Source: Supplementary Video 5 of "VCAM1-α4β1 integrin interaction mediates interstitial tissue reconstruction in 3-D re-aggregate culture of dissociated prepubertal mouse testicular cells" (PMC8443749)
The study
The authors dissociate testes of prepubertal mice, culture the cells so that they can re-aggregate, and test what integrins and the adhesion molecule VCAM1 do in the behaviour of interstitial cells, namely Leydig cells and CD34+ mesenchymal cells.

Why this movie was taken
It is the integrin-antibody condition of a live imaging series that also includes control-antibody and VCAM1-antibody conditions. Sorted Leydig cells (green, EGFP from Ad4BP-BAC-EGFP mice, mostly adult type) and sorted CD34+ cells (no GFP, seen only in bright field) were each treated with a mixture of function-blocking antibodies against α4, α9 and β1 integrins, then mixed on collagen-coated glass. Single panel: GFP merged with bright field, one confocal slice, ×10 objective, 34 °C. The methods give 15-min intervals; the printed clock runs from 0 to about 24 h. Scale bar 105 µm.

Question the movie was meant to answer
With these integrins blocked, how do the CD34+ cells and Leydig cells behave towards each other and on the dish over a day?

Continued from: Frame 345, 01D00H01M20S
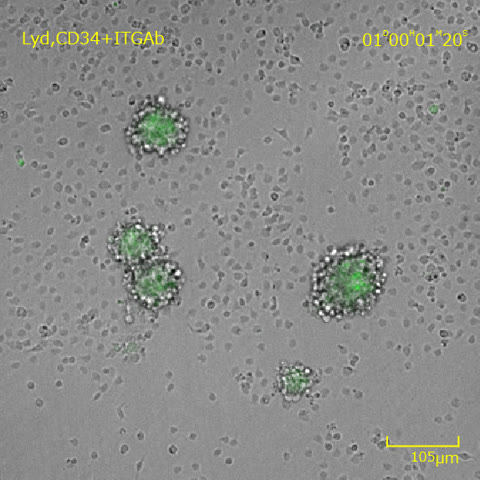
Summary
In the testis, Leydig cells and CD34+ mesenchymal cells share the interstitium. Integrins can grip matrix, and α4β1 and α9β1 can also bind VCAM1 on neighbouring cells. With these integrins targeted, two behaviours separated. Leydig-rich clumps, already present at 0 h, flexed for about 2 h while tightening slightly, then drew in their projections and rounded. Between 1 and 8 h the three larger clumps lost about a third of their projected area, and by 24 h about half. A small clump fused with one lobe of the neighbouring aggregate by 11.8 h, but that aggregate still had two GFP-rich cores at 24 h. The largest clump swung between tapered and oval forms before ending as a broad oval. By 15.8 h most clumps had a GFP-rich core and a GFP-poor rim. Cadherin-based adhesion and cortical tension probably drove the rounding. Meanwhile the scattered GFP-negative cells, probably mostly CD34+, flattened onto the collagen, mostly in the first 3 h. They touched more often until about 5 h, then separated again, and stayed short and dispersed; fewer than one in five were clearly elongated.

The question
The GFP-negative cells attached and flattened but did not visibly stream toward Leydig cells; they typically moved only about 3 µm net per 2 h after the first 3 h. Two cells reached an aggregate's cleft at close range from about 10 h, and one rounded up into its rim by about 15 h. Leydig clumps stayed together and rounded without spreading onto the collagen.

The other movies sharpen this. Clumps are present at the start and tighten by a similar amount with control or VCAM1 antibody, so these integrins seem dispensable for clump cohesion and rounding. Control cells flatten similarly and also show no measurable mass convergence in 24 h, so the absence of streaming alone is weak evidence. Differences are subtler: control GFP-negative cells begin far more grouped, move about a third farther over 2 h, and some extend long processes toward a clump at 14-20 h. In other work CD34+ cells approach and enter Leydig aggregates this way, and VCAM1 antibody suppresses it (PMC9455925). One field per condition, unequal density and incomplete blockade limit the inference, and this movie cannot separate lost VCAM1 binding from lost matrix grip. CD34+ identity inside clumps is also unresolved.

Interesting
First, the scattered cells begin as singles: about a tenth of their footprint is in groups, against about half with control antibody. Blocked CD34+ cell-to-cell adhesion is plausible, since α4, β1 or VCAM1 antibodies stop their re-aggregation in other work (PMC9455925), but local density or dispersal could differ. Confidence is moderate. Matched densities, replicate fields and single-antibody conditions would test it.

Second, clumps acquire GFP-rich cores and GFP-poor rims (15.8 and 24 h). In other work co-cultured aggregates carry Leydig cells inside and CD34+ cells outside (PMC9455925), yet Leydig cells cultured alone in this series also form GFP-poor rims. Rim cells could be CD34+, GFP-low, dying or outside the slice. I am sure of the pattern, unsure of its cause. Z-stacks with labelled CD34+ cells and a death dye would discriminate.

Third, two rounded lobes stay joined for hours without merging, with GFP-poor cells between their cores, whereas a two-core control clump became one by 24 h. Some VCAM1-antibody pairs also stay separate. Blocked contacts, intervening cells or internal tension might delay fusion. Confidence is moderate for the arrest, low for its cause with so few pairs. Scoring many pairs, with 3D imaging and cadherin or actomyosin inhibition, would test this.

